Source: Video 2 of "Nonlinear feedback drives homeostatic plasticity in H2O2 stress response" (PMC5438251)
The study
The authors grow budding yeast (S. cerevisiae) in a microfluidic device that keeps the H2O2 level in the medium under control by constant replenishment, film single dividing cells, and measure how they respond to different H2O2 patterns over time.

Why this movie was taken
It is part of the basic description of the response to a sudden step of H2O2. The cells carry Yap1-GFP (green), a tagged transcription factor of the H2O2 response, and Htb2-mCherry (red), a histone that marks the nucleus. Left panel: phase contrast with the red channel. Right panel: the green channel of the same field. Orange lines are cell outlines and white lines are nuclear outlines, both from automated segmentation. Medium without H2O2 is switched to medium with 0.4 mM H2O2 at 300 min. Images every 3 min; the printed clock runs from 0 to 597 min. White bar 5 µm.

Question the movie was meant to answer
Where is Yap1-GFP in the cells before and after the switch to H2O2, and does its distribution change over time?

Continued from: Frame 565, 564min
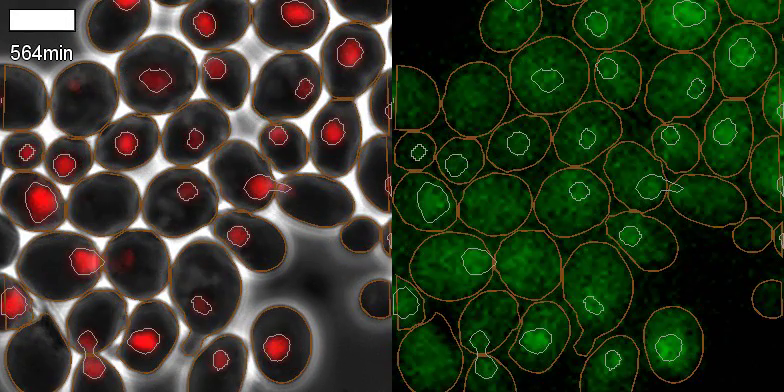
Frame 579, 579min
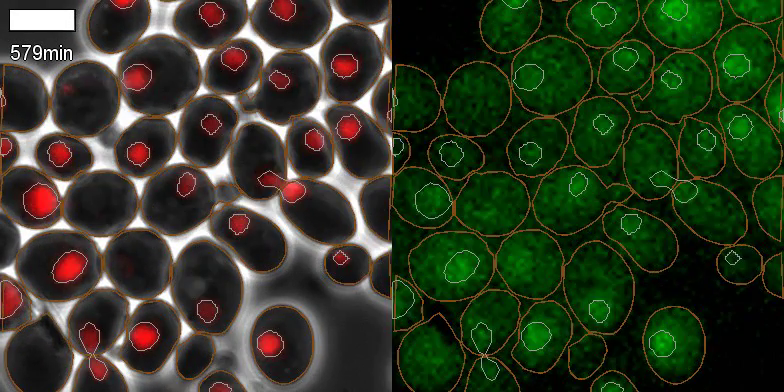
Cells under constant peroxide still split into those that segregate chromatin promptly and those that move it without dividing it. In the right-central pair, the crossing nucleus now looks more like transit than anaphase: Htb2-mCherry forms two lobes by 570 min, but most is in the bud by 573 to 579 min, with a tail reaching back to the mother. The lower-left pair's lobes remain joined at the neck about 20 min after the nucleus entered it, far longer than a normal anaphase here. Both buds emerged under peroxide, so the hold is not confined to cells caught in mid-cycle by the switch.

Two older pairs reach and retreat again. The upper-left nucleus enters its partner at 567 min and withdraws by 570 min, while the lower-central one leaves the neck after 567 min. By contrast, a right-edge bud gains a small nucleus by 570 min, and new buds emerge on upper-right and central cells from about 573 to 576 min.

Yap1-GFP stays mostly diffuse with modest nuclear enrichment, so neither the holds nor the new growth tracks a renewed alarm.

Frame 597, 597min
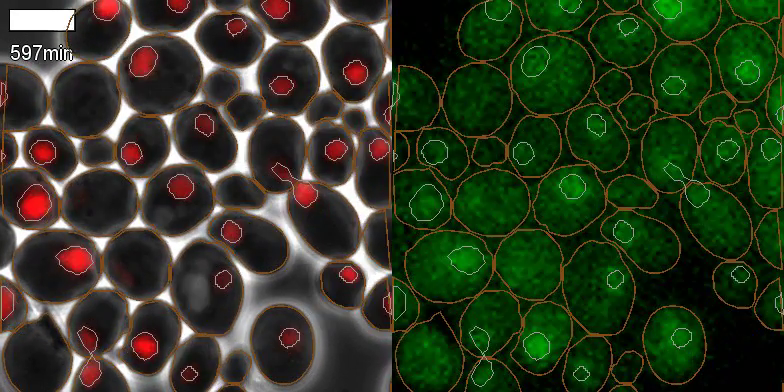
The colony ends the movie still growing under constant peroxide, with its unequal success at mitosis intact. The large lower cell divides promptly: its nucleus lies near the bud at 579 to 582 min, histone appears in the bud at 585 min, and by 588 min Htb2-mCherry marks a small nucleus in each. The central bud and several upper and left-side buds also enlarge within 18 min.

Chromatin elsewhere stays tethered. The right-central pair seems to part at 582 to 588 min but is bridged again at 591 and 597 min, with most histone in the bud. The lower-left pair's lobes still meet at the neck after almost 40 min. The upper-left nucleus touches the neck at 582 and 594 min, then withdraws.

Yap1-GFP remains mostly diffuse, with nuclear contrast about 1.5 times the nearby cytoplasm, slightly below its level before the switch, though both compartments are brighter than then. Across the movie, then, Yap1 enters nuclei within minutes and its nuclear contrast returns to baseline over about an hour while the dose persists, probably because scavenging catches up with inflow. Ending the alarm does not by itself clear the mitotic delays.

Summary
Yap1 shuttles between cytoplasm and nucleus. Other work shows that peroxide, relayed by Gpx3, oxidises Yap1 and blocks its export by Crm1; nuclear Yap1 then induces antioxidant genes until it can be reduced and exported again. Before the switch (0 to 297 min), the colony grows from two nucleated cells to fifteen, mothers divide about every 80 to 110 min, and Yap1-GFP is dim and mostly diffuse, with mild enrichment in nearly every nucleus. After the 300 min switch, Yap1 enters every visible nucleus between 315 and 318 min, whatever the cycle stage; the wait is probably mostly medium delivery. Nuclear Yap1 stays near its peak until about 345 min, then falls, and its contrast is close to baseline by 381 to 396 min, although peroxide is still supplied. Scavenging has probably caught up with inflow. Growth is lowest around 366 to 390 min and picks up by 420 to 450 min, with abundant budding by 492 to 510 min. Mitosis recovers unevenly: some cells separate chromatin in 3 to 6 min (519 to 534 min), while others keep a nucleus at or through the neck up to 597 min.

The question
Before H2O2, Yap1-GFP lies throughout the cell, with nuclei about 1.7 to 1.9 times the nearby cytoplasm. After the switch it moves into nuclei within one 3 min step as the cytoplasm dims (315 to 318 min), raising this contrast to about 4. Its distribution then changes again: contrast is about 2.9 near 354 min, 1.9 at 381 to 396 min, and 1.5 to 1.6 from 447 to 597 min, slightly below where it began. The movie answers the location question clearly: strong nuclear accumulation is transient under a sustained step, and location returns fully to baseline. Nuclear brightness does not, staying about 1.6 to 1.7 times its earlier level because the whole cell is brighter. The movie answers the cause only partly, because internal H2O2, Yap1 oxidation and antioxidant levels are not shown.

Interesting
1. Some pairs hold undivided chromatin at or through the neck long after the Yap1 alarm ends. One is held from about 264 to 444 min, the top pair from 429 to 543 min, and the upper-left pair from 288 min to the end; once released, separation takes minutes. In other work, cells held before anaphase show chromatin shifting across the neck every 5 to 15 min, and DNA damage can provoke this (PMC5365125). The delay is clear, its cause is not. Two of these pairs stalled before the switch, and the light used to excite GFP can itself raise H2O2 in yeast (PMC5376668), so imaging stress could contribute. Two held pairs made their buds after adaptation, so it is not only cells caught in mid-cycle. Test: image tubulin, securin and Rad52 with an unswitched control and lower light, and delete RAD9 or MAD2.

2. Yap1-GFP signal in the cytoplasm roughly doubles from before the switch to 447 to 597 min, and nuclear signal rises too, while empty background stays flat. More Yap1 could prime cells for later stress; autofluorescence and light from crowded neighbours could also explain it. Moderate confidence. Test: untagged cells, immunoblots and cycloheximide.

3. Location recovers before growth. Yap1 contrast is near baseline by 381 to 396 min, when tracked cells are barely expanding. In a companion movie of the same step, mean growth rate falls from about 0.65 to 0.15 µm³/min near 360 min and takes until about 540 min to come close to its former value. Repair of damage may take longer than clearing peroxide, or growth may be held down by a separate signal. The order is fairly clear, the cause a guess. Test: pair Yap1 with an H2O2 sensor and growth in the same cells, with peroxiredoxin mutants.

